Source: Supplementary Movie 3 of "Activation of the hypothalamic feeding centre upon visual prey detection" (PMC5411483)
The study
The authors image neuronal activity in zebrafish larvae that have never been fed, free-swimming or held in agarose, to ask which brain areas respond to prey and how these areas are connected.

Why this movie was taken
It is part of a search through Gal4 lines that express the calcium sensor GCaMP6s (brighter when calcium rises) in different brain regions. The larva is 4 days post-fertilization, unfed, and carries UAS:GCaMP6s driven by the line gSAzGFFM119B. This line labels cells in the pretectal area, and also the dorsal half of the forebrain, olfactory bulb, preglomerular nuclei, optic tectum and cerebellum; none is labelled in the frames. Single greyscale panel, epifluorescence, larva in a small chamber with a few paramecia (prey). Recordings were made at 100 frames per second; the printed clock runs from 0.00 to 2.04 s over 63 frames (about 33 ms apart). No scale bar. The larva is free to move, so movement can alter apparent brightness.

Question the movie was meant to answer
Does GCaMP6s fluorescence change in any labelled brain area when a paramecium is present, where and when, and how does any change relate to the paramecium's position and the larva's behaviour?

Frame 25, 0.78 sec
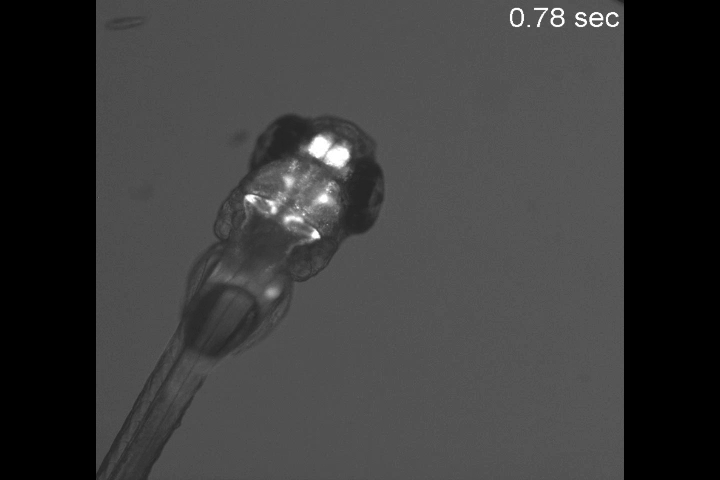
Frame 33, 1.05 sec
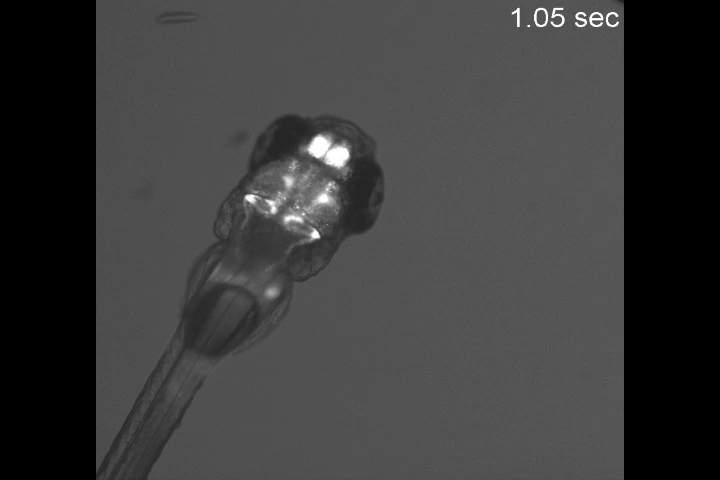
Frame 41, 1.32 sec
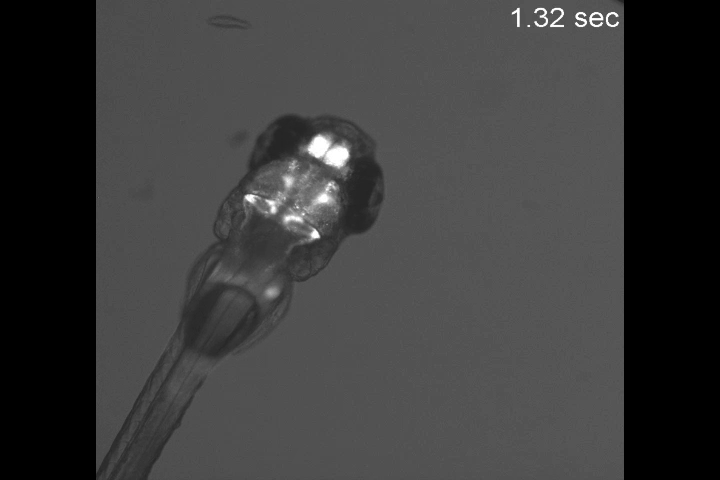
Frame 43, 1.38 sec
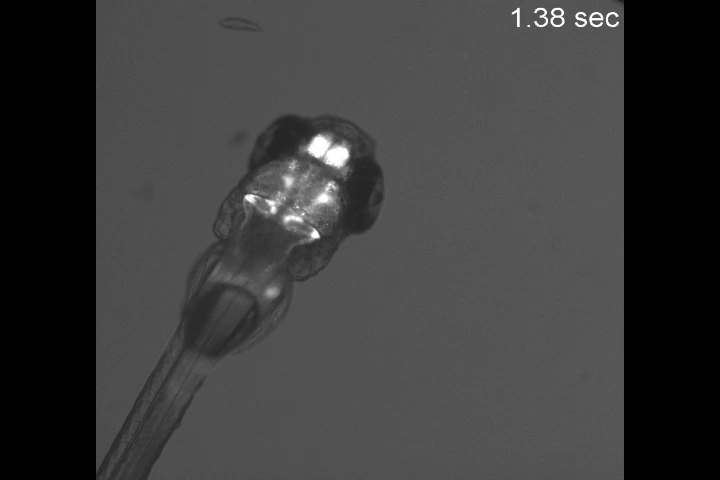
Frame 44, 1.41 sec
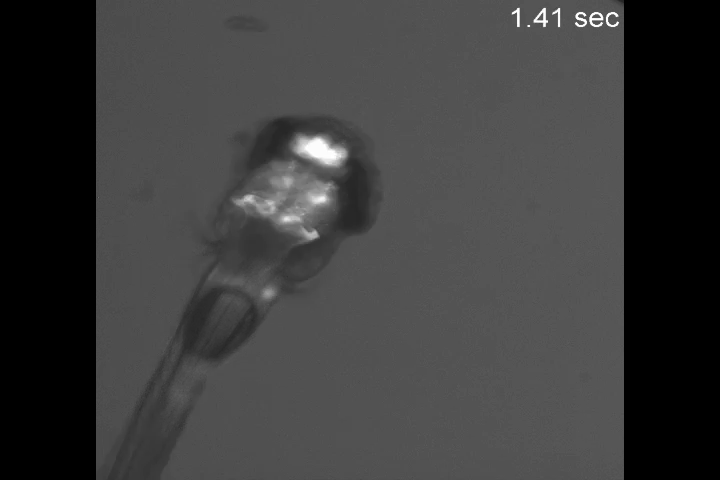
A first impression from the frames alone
The right pretectum ramps up for about 0.75 s in a motionless larva before any turn or visible convergence. Seen: after a flat baseline, the right cluster climbs smoothly from about 0.66 s to about 50 percent above baseline at 1.38 s. The head is still throughout, and the midline and cerebellar bands stay level. Established: retinal output crosses, so prey seen by the left eye should drive the right side. Inference: this is a true prey-linked calcium rise in a never-fed larva. The long ramp, rather than a brief transient, could mean accumulating visual evidence before a hunt. It could equally be slow GCaMP6s summing steady firing.

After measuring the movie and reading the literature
Brain's prey detector brightens before fish turns
While an unfed young zebrafish sat still, a small visual area on the right side of its brain brightened steadily for about 0.7 seconds as a paramecium approached on its left, and only then did it turn and bring its eyes together; the original paper already plots this.

What cannot be tested comes first: this is one event in one larva, without a no-prey period or reference channel, so mechanism and any decision threshold stay open.

What is seen is clear. The larva holds still for 1.38 s while the front of its right pretectal cluster brightens. After registration the signal is flat to frame 18, leaves baseline at frame 21 (0.66 s) and reaches 1.36 times baseline at frame 43. Of 459 positions tested over the head and trunk, 14 rise by more than 5 percent, and 12 of those are in the right cluster or just behind it. The head drifts by under half a pixel, and correcting this enlarges the rise. The observation is confirmed.

Two details were missed. The left pretectum also rises, from about frame 30 to 1.11, so the response is right-first, not right-only. The left eye rotates by about 2 degrees before the large convergence.

The paramecium is on the left. Since retinal output crosses, the right side should lead. Two embedded movies agree. In Movie 4 the left side leads when prey comes from the right and the right side when it comes from the left; both rises precede the eye movement. In Movie 5, labelled as without convergence, both main events show slow rises led by the left side, with prey ahead or on the right. The leading side is opposite the prey in 5 of 5 events. A moving spot is also followed by a gradual rise.

Some measurements cut the other way. The rises before movement in Movie 4 are larger than those in Movie 5, though uncalibrated between movies, and the authors also say signals were often larger with convergence. Intact fish show only weak hemifield bias on average. A link to starting the hunt is therefore not excluded, but visual drive and a slow sensor are enough.

The source paper already contains this result. Figure 2c plots both pretecta from this recording, right first, with a gap at the movement. The authors write that fluorescence rose before the eye movements and that responses need not lead to convergence; EGFP in these cells stays flat beforehand. Bianco and Engert had already suggested ramping to threshold, in the tectum, and later work tied pretectal cells to starting a hunt. What is left as new is small checks. The finding is sound but already published, so it scores low.

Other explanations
1. Accumulation of evidence to a hunt threshold (about 15%). For: rises precede movement in 3 of 3 events with a bout (main 1, Movie 4 two); they are larger than in Movie 5's two events without convergence, and the authors note larger signals with convergence. Against: both Movie 5 events also climb slowly with no convergence, and a spot suffices. The test (many hunts, hunt versus no-hunt trials with matched prey, deconvolution) cannot be run on these movies.
2. Motion or focus artefact (under 5% before frame 43). For: slow drift makes edge dipoles; 2 of 459 positions fall below 0.95. Against: registration enlarges the signal; EGFP is flat. After frame 44 this cannot be excluded.
3. Codec blending, saturation or scaling (under 3%). For: frames 1-2 identical, early frames sharpen, clock digits blend. Against: the rise is later, local and unsaturated; water is unchanged.
4. Signal tied to eye movement, not prey (under 10%). For: about 2 degrees of left-eye rotation before the bout. Against: the clear shift, from about 1 s, follows the 0.66 s onset; Movie 5 rises lack convergence. In Movie 4 the left cerebellar ROI instead jumps at the eye movement, and the pretectum leads it.

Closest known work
Nearest: PMC5411483 (source, opened): the same recording and trace, read as prey detection. Left as new here: the subpixel-drift and grid checks, and the 2-degree left-eye shift; none changes the biology.
PMC4386024 (Bianco and Engert 2015, passages opened): tectal assemblies active before convergent saccades, in many cases by more than one second, with the speculation that activity "ramps up" or accumulates to a threshold. Differs: tectum, tethered larvae, virtual prey.
PMC6783268 (Pretectal neurons control hunting behaviour, 2019, passages opened): pretectal cells linked to hunting initiation; stimulation induces hunting, ablation impairs it. Differs: another line, virtual hunting; no ramp analysis seen in the passages read.
PMC4281881 (Semmelhack 2014, passages opened): retinal axons in pretectal AF7 respond to prey-like dots and paramecia. Differs: retinal inputs, embedded larvae.
PMC3678101 (2013 prey-capture review, abstract only): not opened.

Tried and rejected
Large ROIs over the right cluster diluted the rise (1.13), because a bright posterior core changes little. An ROI on the bright left core showed no left response (0.99), and a spot beside it fell to 0.94; the anterior cells, where Fig. 2b circles the left pretectum, do rise. In Movies 4 and 5 the first ROI search caught coloured legend text and was redone on the circles. An early small Movie 5 rise (about frames 93-130, prey on the left) occurs on both sides and abuts the title transition, so it was not counted. Eye angles at threshold 38 were unstable. Post-turn registration left high residuals, so those values are indicative only. Prey angular size rests on a crude head centre and is not used. A hunt threshold could not be tested.

